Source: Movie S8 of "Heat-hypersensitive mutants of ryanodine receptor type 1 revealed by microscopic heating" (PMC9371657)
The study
The authors use a focused infrared laser to warm cells locally and briefly, and image calcium at the same time. They compare cells and muscle fibres carrying normal ryanodine receptor type 1 (RyR1, a calcium release channel of the sarcoplasmic reticulum) with ones carrying mutations linked to malignant hyperthermia.

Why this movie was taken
It shows a skeletal muscle fibre isolated from the flexor digitorum brevis of a wild-type mouse, the comparison for fibres from mice heterozygous for the RyR1 mutation R2509C. The fibre is loaded with the calcium indicator Cal-520 (green, brighter when cytosolic calcium rises). Single panel, confocal fluorescence. The base temperature is 23°C and the heat pulse raises it by about 9°C. The printed clock runs from -4.956 s to 10.033 s, about 0.12 s per frame; zero is probably the start of heating, but this is not stated for the movie, nor is the time heating ends. Scale bar 50 µm.

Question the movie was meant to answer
Does the calcium signal or the shape of a wild-type muscle fibre change around a heat pulse of this size, and if so when, where and how much?

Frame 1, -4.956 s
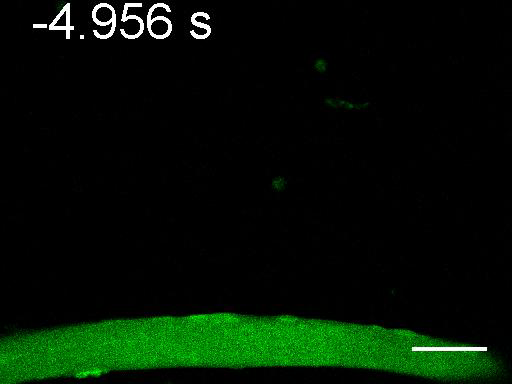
This is a single skeletal muscle fibre, a multinucleate cell packed with myofibrils, each wrapped in calcium-storing sarcoplasmic reticulum (SR). Normally an action potential runs into the transverse tubules, where the voltage sensor Cav1.1 mechanically opens RyR1; calcium leaves the SR, binds troponin and lets myosin pull on actin, until SERCA pumps it back. The experiment bypasses this voltage signal and asks whether warming from 23 to about 32°C is itself enough to make normal RyR1 release calcium, or to shorten the fibre by acting on the contractile proteins. Malignant hyperthermia mutations are known to make RyR1 leakier and easier to open, so this wild-type fibre sets the reference.

About five seconds before clock zero, the fibre appears to be at rest. Cal-520 gives a moderate, nearly even signal along its length, with no local release site or wave front, so the dim glow probably reflects low resting calcium plus dye content; one frame cannot give an absolute level. The fibre is about 35 µm wide, smooth-edged and gently bowed, without contraction knots or blebs, which suggests an intact membrane. Small brighter patches at its margins are probably peripheral nuclei or attached cells that hold more dye. Its bowed, apparently slack shape should make any shortening easy to see.

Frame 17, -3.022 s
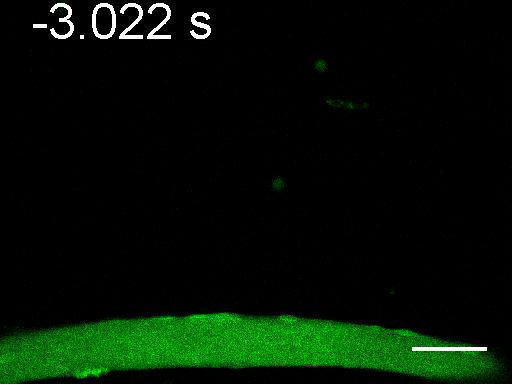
The fibre stays at rest through these two seconds at 23°C: Cal-520 remains even from the centre to the tapering end, with no local flash, travelling wave or steady climb, and the bowed outline holds its position, so the sarcomeres are not visibly shortening. A steady signal means that calcium leaking from the SR and entering across the surface membrane is probably balanced by SERCA and membrane extrusion. It does not mean that RyR1 is completely silent, because small, brief openings could be lost in the pixel noise at about 0.12 s per frame.

This stillness also argues against spontaneous twitching and against the imaging light itself provoking release or contraction, at least so far. It gives a stable baseline for both calcium and shape, against which a change after clock zero could be tied to the heat pulse.

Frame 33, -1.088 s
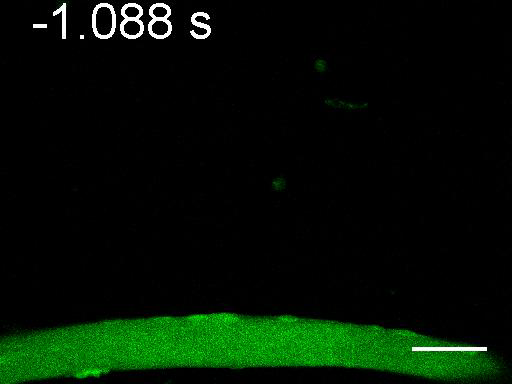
The fibre remains at rest to about one second before clock zero: Cal-520 stays level along its whole length, with no local release, wave or drift beyond pixel noise, and its margins and bowed outline hold still, so the sarcomeres are not shortening. Nearly four seconds of this quiet means that calcium leak and removal stay in balance at 23°C, and that repeated scanning is neither visibly loading the cytosol with calcium nor noticeably bleaching the dye.

The steady level matters for what follows, because warming could change the signal in two ways. RyR1 opening would raise it, whereas heat by itself usually dims fluorescent dyes and can also shift their calcium affinity. With a flat baseline, even a modest step in either direction after heating starts should be readable, although its direction alone will not prove a change in calcium.

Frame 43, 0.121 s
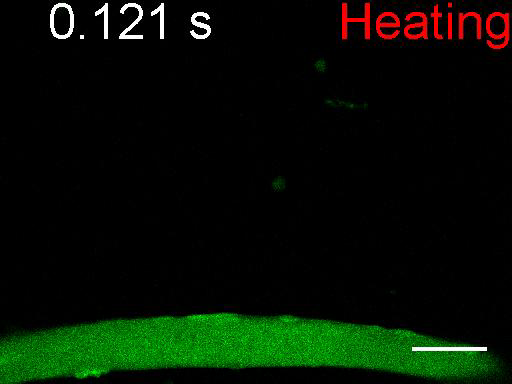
The fibre has now entered the heat pulse without a visible burst of calcium release or a twitch. The "Heating" label appears at 0.121 s and was absent at -0.121 s, which supports clock zero as the start of warming. Cal-520 holds its resting level up to that point, then looks slightly dimmer along the fibre, including the bright marginal patches.

This even, rapid dimming is probably heat lowering the dye's fluorescence rather than calcium falling. Warming does speed SERCA, but resting calcium is already low and unlikely to drop this much so soon. The dimming could also mask a small RyR1 leak.

Normal RyR1 has therefore not opened en masse in the first tenth of a second: voltage-triggered release raises calcium within milliseconds and would probably outweigh the dimming. The bowed outline also holds, so warming has not yet produced visible shortening through the contractile proteins. A slower response remains possible.

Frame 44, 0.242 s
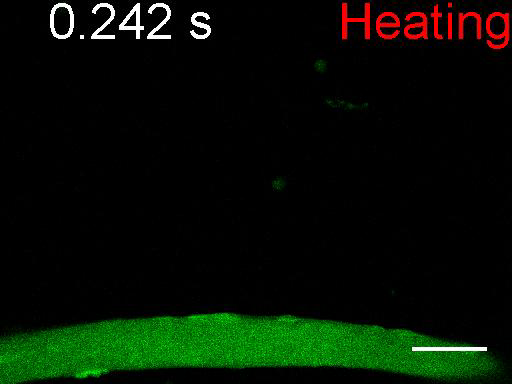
The fibre stays relaxed through a second frame of heating, with no sign of coordinated calcium release. Cal-520 shows no local flash or wave but keeps dimming evenly along the length, now to about 7% below rest, well beyond the frame-to-frame noise. That fits the dye losing brightness as the fibre warms, better than SERCA clearing calcium that was already low.

Patches on the margins about 200 µm apart keep their separation to within a few tenths of a micrometre, so the sarcomeres are not yet visibly shortening. About a quarter of a second into warming, neither RyR1 nor direct thermal activation of the thin filaments has produced a detectable contraction. The dimming is still under way, so the temperature has probably not settled, and a slow leak through RyR1 could be hidden beneath it. The signal after heating ends will help separate these: a dye effect should reverse as the fibre cools, whereas accumulated calcium could leave it above baseline.

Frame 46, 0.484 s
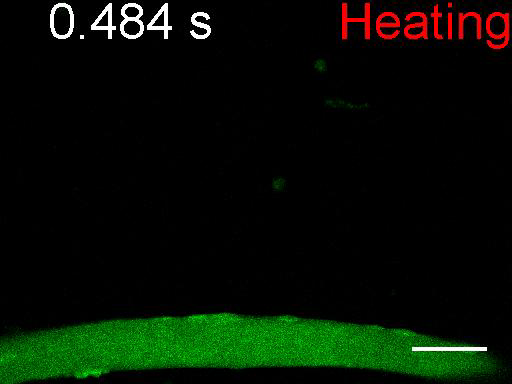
The fibre is still warming nearly half a second into heating, and shows no visible calcium release. Cal-520 has gone on falling, to about 10% below rest, evenly along the fibre and in ever smaller steps, as expected if the dye follows a temperature approaching its new level. The same decelerating curve could in principle come from SERCA clearing calcium, but loose dye-bearing debris beside the fibre dims as well, which SERCA in the fibre cannot explain.

Wild-type RyR1 is probably still mostly closed, held in check by the resting voltage sensor and by cytosolic magnesium, which is known to inhibit the channel. A small leak matched by faster SERCA pumping would look the same here. Marginal patches keep their separation almost exactly, so any shortening is at the limit of detection. The blurred tapering end has drawn back by about 2 µm, part of which is simply the dimmer signal.

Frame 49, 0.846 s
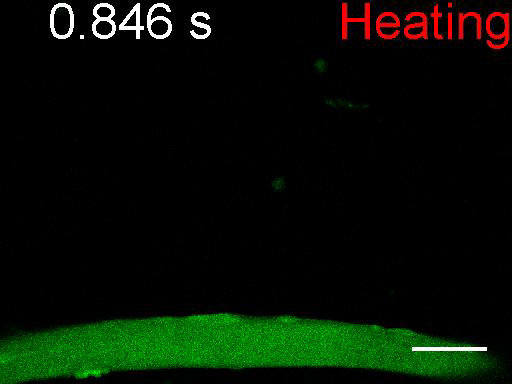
The fibre is beginning to shorten after about 0.85 s of heating, without any visible calcium release. Patches on its opposite ends draw together by about 1 µm over 200 µm, some 0.5%, and the blurred tapering end has receded by nearly 5 µm, while debris on the dish stays put. Cal-520 reached about 11% below rest at 0.604 s and has levelled off, so the temperature has probably settled; there is no flash or wave.

The lack of a climb is informative because an SR leak that outran removal would add calcium to the cytosol frame after frame, and rising calcium can itself open more RyR1. No such build-up is visible. The slight shortening therefore more probably comes from warmth acting on the contractile proteins: thin filaments of fast skeletal muscle are known to slide without calcium above about 30°C in vitro (PMC10591409). A very small calcium gain hidden by the dimmed dye remains possible.

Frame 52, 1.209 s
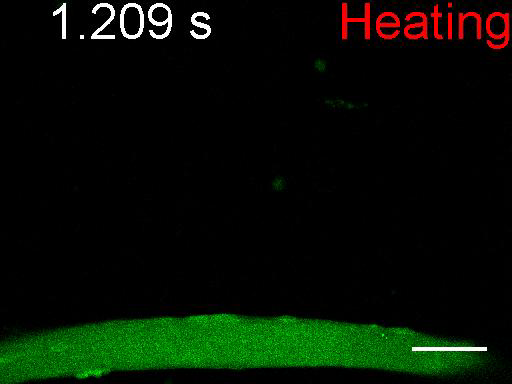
The fibre keeps shortening slowly past 1.2 s of heating, while resting calcium shows no visible rise. The marginal patches have drawn about 1.8 µm closer over 200 µm, close to 1%, and the tapering end has receded by about 11 µm. That is far more than the shortening alone would give, so the tip is probably also lifting out of the focal plane. Cal-520 stays level at about 11% below rest, with no wave or build-up, so the shortening is not following a calcium transient.

A pair of adjoining bright points near the margin, toward the tapering end, appears only in the last frame. Each is about a micrometre across, so brief openings of a few RyR1 channels are conceivable, but such sparks are known to be rare in intact resting mammalian fibres (PMC2575405). Noise or a dye-rich speck moving into focus is at least as likely. Whatever their source, they have not recruited neighbouring release sites by this frame. Sustained warmth has not visibly driven normal RyR1 into regenerative release.

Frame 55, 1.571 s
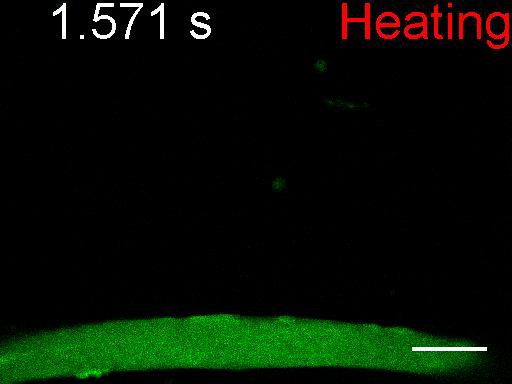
The fibre goes on shortening past 1.5 s of heating, still with no visible calcium release. The marginal patches are now about 3 µm closer over 200 µm, or 1.5%, and the tapering end has receded by about 14 µm, part of it probably by leaving focus. Cal-520 stays level at some 11% below rest. Shortening that builds over a second while the calcium signal is flat is unlike a twitch, and fits weak, steady cross-bridge cycling in the warm.

The bright points near the margin are already gone in the next frame, at 1.330 s, and nothing spreads from where they were. A stationary dye-rich speck would more likely have lingered. A calcium spark, known to last only tens of milliseconds, and noise would both vanish this fast, so one frame cannot separate them. If a few RyR1 channels did open, their calcium did not trigger neighbouring sites. That would fit adult mammalian muscle, where RyR1 is held mainly under voltage-sensor control and calcium alone is known to be a weak trigger.

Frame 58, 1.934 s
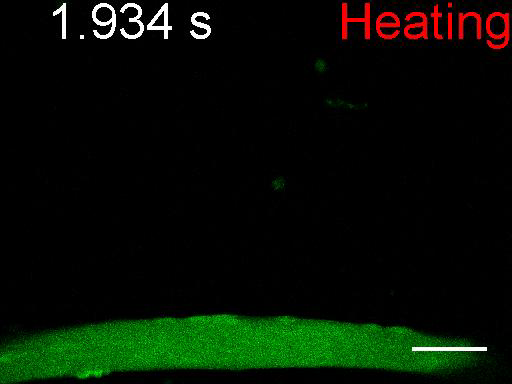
The fibre remains slightly shortened after nearly 2 s of warming, and its shape is still changing slowly. The marginal patches stay about 3 µm closer than at rest, and the tapering end has receded a little further, to about 17 µm, more than the 1.5% shortening can account for. The fibre is therefore probably bending or tilting its tip out of focus as well. The bowed outline has shifted by about a micrometre with it.

Cal-520 holds about 10 to 11% below rest with no flash or wave, and no new bright point appears. If warmth were steadily filling the cytosol through leaky RyR1, or through calcium entry across the surface membrane, a distinct upward drift should probably have begun. Leak and removal therefore appear to be near balance at the warmer temperature, although both may be running faster than at 23°C. Shortening under these conditions points to the myofibrils responding to heat directly or becoming more sensitive to resting calcium.

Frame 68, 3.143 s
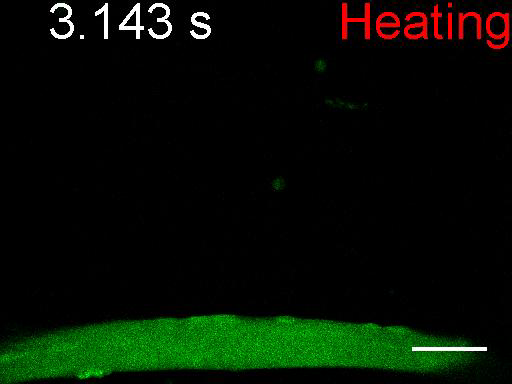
The fibre has shortened further over this 1.2 s, to roughly 2.5% at about 3.1 s of heating, with no calcium burst. The marginal patches are about 5 µm closer over 200 µm, and the faint cross-striations, the sarcomere repeat, have narrowed from about 2.01 to about 1.96 µm. The sarcomeres themselves are thus contracting, which a tilt of the fibre would hardly explain: a tilt of this size would carry it out of the focal plane. The tapering end has receded by about 21 µm, mostly beyond what shortening gives.

Cal-520 stays about 10% below rest, without a flash or wave. About 32°C, if the full rise is reached, is still below a mouse's core temperature and probably close to what a paw muscle experiences in life, so normal RyR1 has to stay largely closed there. Partial activation of thin filaments by warmth is the likelier cause of the contraction. A small leak acting on warm, more calcium-sensitive filaments cannot be excluded.

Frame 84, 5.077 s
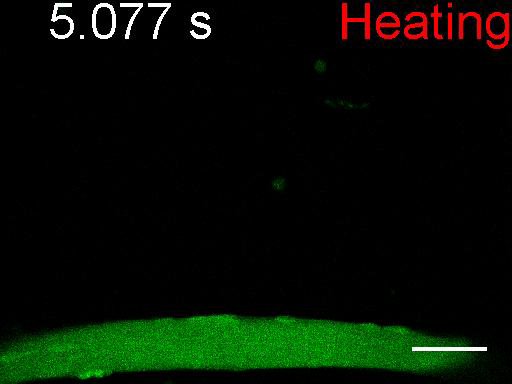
The fibre reaches a plateau of shortening during these two seconds and holds it to the end of about 5 s of heating. The marginal patches are nearly 6 µm closer over 200 µm, close to 3%, and the sarcomere repeat has narrowed from about 2.01 to 1.95 µm. The tapering end has stopped receding. This is a weak, slow contracture, graded along the fibre without knots, and not a twitch.

Cal-520 still lies about 10% below rest, with no flash or wave, although it has crept up by about 1% of the resting level since 1 s. That creep may be a trace of calcium or only the moving fibre. Heat is known to loosen the hold of troponin and tropomyosin on actin, and resting force in intact and skinned rabbit skeletal fibres rises more steeply between 30 and 40°C (PMC7179743). Direct activation of the thin filaments, perhaps aided by higher calcium sensitivity, is therefore the likeliest source of this shortening, with normal RyR1 still mostly closed.

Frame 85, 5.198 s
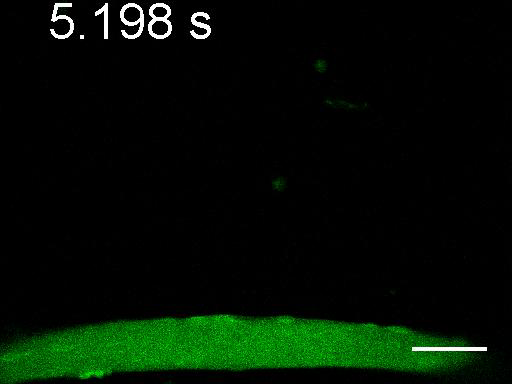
The fibre has just been released from the heat pulse and is still shortened by nearly 3%, with no calcium release or twitch at the switch-off. The "Heating" label is gone at 5.198 s, putting the end of heating after 5.077 s, so warming lasted about 5 s. The marginal patches and tapering end have hardly moved, because the myofibrils need time to relax.

Cooling is a separate test from warming. In HeLa cells, calcium is known to rise as a heat pulse ends (PMC10220034), probably because release channels and SERCA slow by different amounts. In cardiac muscle, abrupt cooling also releases SR calcium, but typically to temperatures far below 23°C (PMC3337403). No such burst is visible at this first moment.

Cal-520 has begun to brighten, from about 10 to 8.6% below rest, evenly and with no flash or wave. That is the direction expected if the dye was dimmed by heat, though one frame of so small a step needs the next ones to confirm it.

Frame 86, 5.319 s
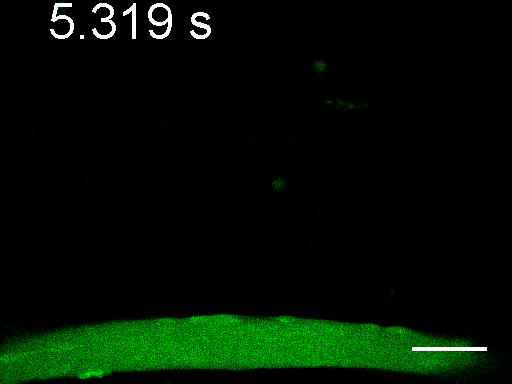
The fibre is starting to relax in this second frame after heating, with no sign of a calcium burst triggered by cooling. The marginal patches have moved about a micrometre apart again, leaving some 2.5% shortening, and the tapering end has advanced by about 5 µm. Relaxation beginning as the fibre cools fits a contraction held up by warmth itself: as the temperature falls, troponin and tropomyosin cover actin again and cross-bridges let go.

Cal-520 has brightened further, to about 6% below rest, evenly from the centre to the tapering end and without a flash or wave. Brightening while the sarcomeres lengthen is the opposite of what a calcium release would do to both, so it is probably the dye recovering as it cools. That supports the reading of the earlier dimming as a heat effect on the dye. A burst set off by the temperature drop could still develop over the next few hundred milliseconds.

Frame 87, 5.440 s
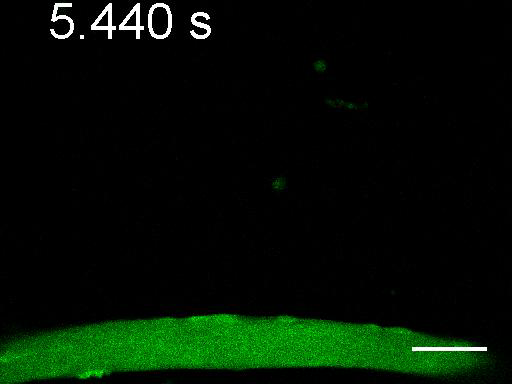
The fibre continues to relax about 0.25 to 0.35 s after heating ended. The marginal patches are still about 4 µm closer than at rest, or 2%, and the tapering end has regained half of what it lost, now about 10 µm short. Cal-520 has risen to about 5% below rest, evenly and with no flash or wave, so dye brightness and fibre length are recovering together as the heat drains away.

If cooling had slowed SERCA sooner than it slowed leak through RyR1, calcium should by now have begun to accumulate, and the fibre should have stayed contracted or shortened more. It lengthens instead, which suggests that leak through normal RyR1 was small enough for the cooler pumps to handle. Cal-520 remains below its resting level, so calcium built up unseen during heating is not evident, although some warmth is probably still dimming the dye.

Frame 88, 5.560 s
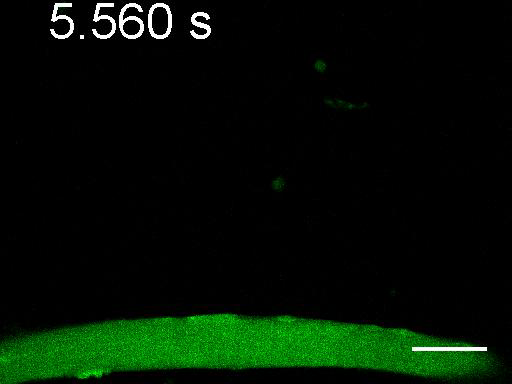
The fibre has relaxed about halfway roughly 0.4 to 0.5 s after heating ended. The marginal patches are about 3 µm closer than at rest, or 1.4%, and most of the tapering end is back in view, within about 3 µm of its old place. Lengthening is clearly faster than the shortening was, which took well over a second to get halfway. Slack fibres have little to pull them out, so elastic structures such as titin, and the fibre's grip on the dish, probably restore the length once cross-bridges detach.

Cal-520 has risen only a little more, to about 4% below rest, with no flash or wave. The smooth lengthening also suggests that the temperature drop did not make the surface membrane fire. An action potential would have opened RyR1 through Cav1.1 along the whole fibre and produced a twitch. A prompt burst on cooling is becoming less likely with normal RyR1, although a delayed response still needs the later frames.

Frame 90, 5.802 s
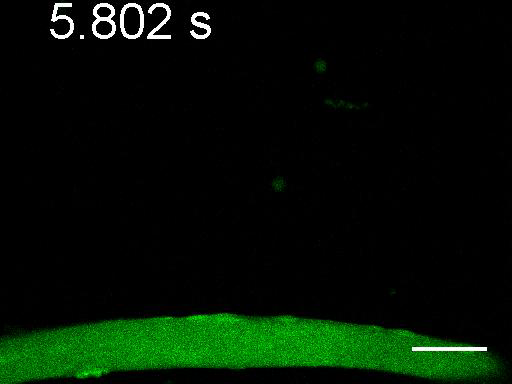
The fibre has nearly regained its length about 0.6 to 0.7 s after heating ended. The marginal patches are within about 1.4 µm of their resting separation, under 1% shortening, and the tapering end is back where it started. Cal-520 has climbed to about 2% below rest, evenly and with no flash, wave or overshoot.

A locally heated fibre should by now be close to 23°C again, because the surrounding solution draws heat away quickly, so most of the temperature fall has probably passed without opening normal RyR1 on a visible scale. Leak and SERCA uptake, both slower in the cold, appear to have returned to balance without a detectable gain in cytosolic calcium.

The brightness has now come back in step with cooling, so most of the dimming was probably the dye's own response to heat. The absence of any overshoot argues against a large calcium load hidden beneath it, and fits a contraction driven by warm filaments rather than by released calcium.

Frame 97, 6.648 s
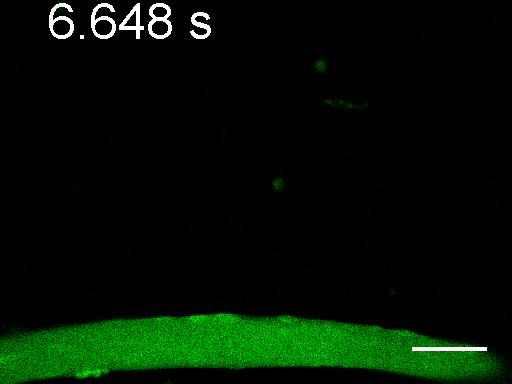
The fibre completes most of its remaining relaxation over this 0.85 s and lies almost at rest about 1.5 s after heating ended. The marginal patches are about a micrometre short of their resting separation, the sarcomere repeat is back to about 2.00 µm, and Cal-520 is 1 to 2% below rest with no flash, wave or climb above baseline.

This quiet makes a delayed cooling burst unlikely with normal RyR1, since the fibre has probably been back near 23°C for most of it. It also bears on the fibre's health. If the heat step had torn the surface membrane, calcium entering from the bath should have produced a local bright zone and probably a contraction knot, and dye would have leaked out. Neither is visible, so the membrane appears to have survived intact. The reversible shortening also shows that the myofibrils could contract. The movie does not show, however, that this fibre can still release calcium when stimulated, because no action potential or RyR1 agonist is applied.

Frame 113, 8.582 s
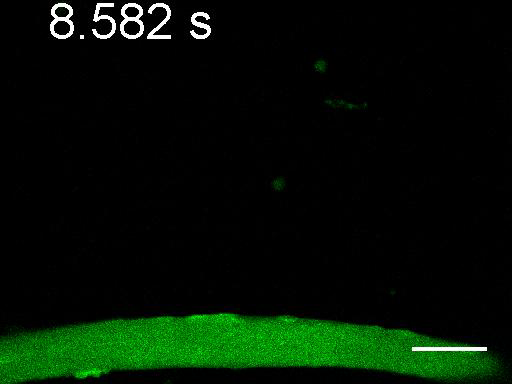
The fibre settles to rest over these two seconds, about 3.4 s after heating ended. The last trace of shortening fades to about 0.2%, under half a micrometre between the marginal patches. Cal-520 stays even from the centre to the tapering end, about 1% below its level before heating, with no flash, wave or climb.

This quiet now covers a slow gain. If the pulse had left some RyR1 channels stuck open or SERCA impaired, calcium should probably have crept upward over these seconds and kept the fibre short, so any lasting harm to either is too small to see. A large hidden loss of calcium from the SR also seems less likely, because a drained SR is known to open calcium entry through STIM1 and Orai1 in muscle, and no rise appears. That is weak evidence, however, since such entry is small and SERCA could absorb it.

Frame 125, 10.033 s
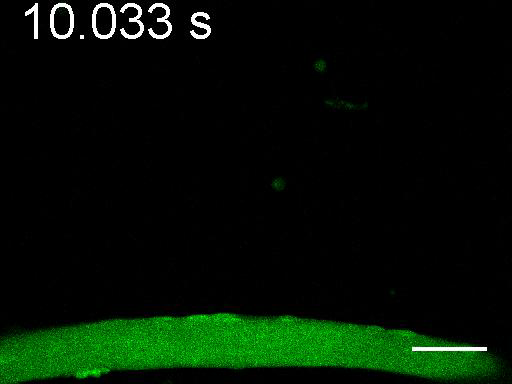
The fibre did not visibly change over this last 1.5 s and ends the movie relaxed, about 5 s after heating stopped. The sarcomere repeat is about 2.01 µm again, as before heating, and the marginal patches are back within about 0.4 µm of their resting separation. Cal-520 is level, some 1% below its starting value, with no flash, wave or climb.

The recovery has now been watched for as long as the heating. The fibre shortened reversibly by about 3% while warm, yet neither the warming step, the warm plateau nor the cooling produced a visible calcium rise. Normal RyR1 thus probably stayed mostly closed, with any leak small enough for SERCA to match, and warmth probably acted on the contractile proteins. Small sparks, or a minor calcium gain hidden by the heat-dimmed dye, could still have gone unseen.

This is one fibre and one size of heat pulse. Whether R2509C lowers the threshold for heat-induced release can be judged only from mutant fibres heated in the same way.

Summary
In skeletal muscle, Cav1.1 normally opens RyR1 when the membrane depolarises; calcium leaves the SR, troponin lets myosin pull on actin, and SERCA restores rest. Here warmth replaced that voltage signal. From -4.956 s the wild-type fibre lay relaxed, with steady Cal-520. The "Heating" label was on from 0.121 to 5.077 s, and no release burst, wave or twitch was seen.

Two reversible changes did occur. Cal-520 dimmed evenly by about 11% within 0.6 s and recovered mostly within 0.7 s of heating's end, with no overshoot; debris beside the fibre dimmed too, so this is probably the dye's response to heat. The fibre also shortened slowly, by about 3%, with its sarcomere repeat narrowing from about 2.01 to 1.95 µm, and relaxed on cooling. Normal RyR1 probably stayed mostly closed while warm myofibrils contracted weakly.

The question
Answered for this fibre, within the limits of the dye. Calcium: no rise above rest occurs during heating or afterwards. Cal-520 falls along the whole fibre, from 4.6% below rest at 0.121 s to about 11% at 0.6 to 1 s. It creeps up to 10% by 5.077 s, and is about 2% below rest at 5.802 s and 1% at the end. A small leak could be masked. In the companion movie of an R2509C fibre given the same size of pulse, Cal-520 instead rises within about 0.25 s and saturates the display, so a large release would have been seen here.

Shape: shortening becomes detectable at about 0.7 to 0.85 s, reaches 1.5% by 1.6 s and about 3% from 3.7 s to the end of heating. It affects the whole length between patches 200 µm apart, halves by about 5.56 s and is gone to within 0.2% by the end. The tapering end recedes by about 21 µm, four times what 3% shortening gives, so the tip probably also leaves the focal plane.

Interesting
1. The slow shortening without a visible calcium rise is probably thermal activation of thin filaments. Fast skeletal thin filaments slide without calcium above about 30°C in vitro, although isolated myofibrils needed about 40°C (PMC10591409). Confidence is moderate, because warm filaments may instead respond to resting calcium or a small leak. Repeating the pulse with a myosin inhibitor such as N-benzyl-p-toluenesulfonamide, and in skinned fibres with calcium clamped, would test this.

2. The dimming may hide a slow RyR1 leak. The 1% upward creep during heating could be such a trace, or just the moving fibre; confidence is low. Heating dye in calcium-buffered solution would give a correction; an SR calcium indicator, with dantrolene or SERCA block, would test for leak.

3. The paired bright points near the margin at 1.209 s, gone at 1.330 s, could be calcium sparks. Confidence is very low, because they fill a few pixels in one frame. Fast line scans across many fibres, with and without heating and a RyR blocker, would show whether such events are real and heat-dependent.

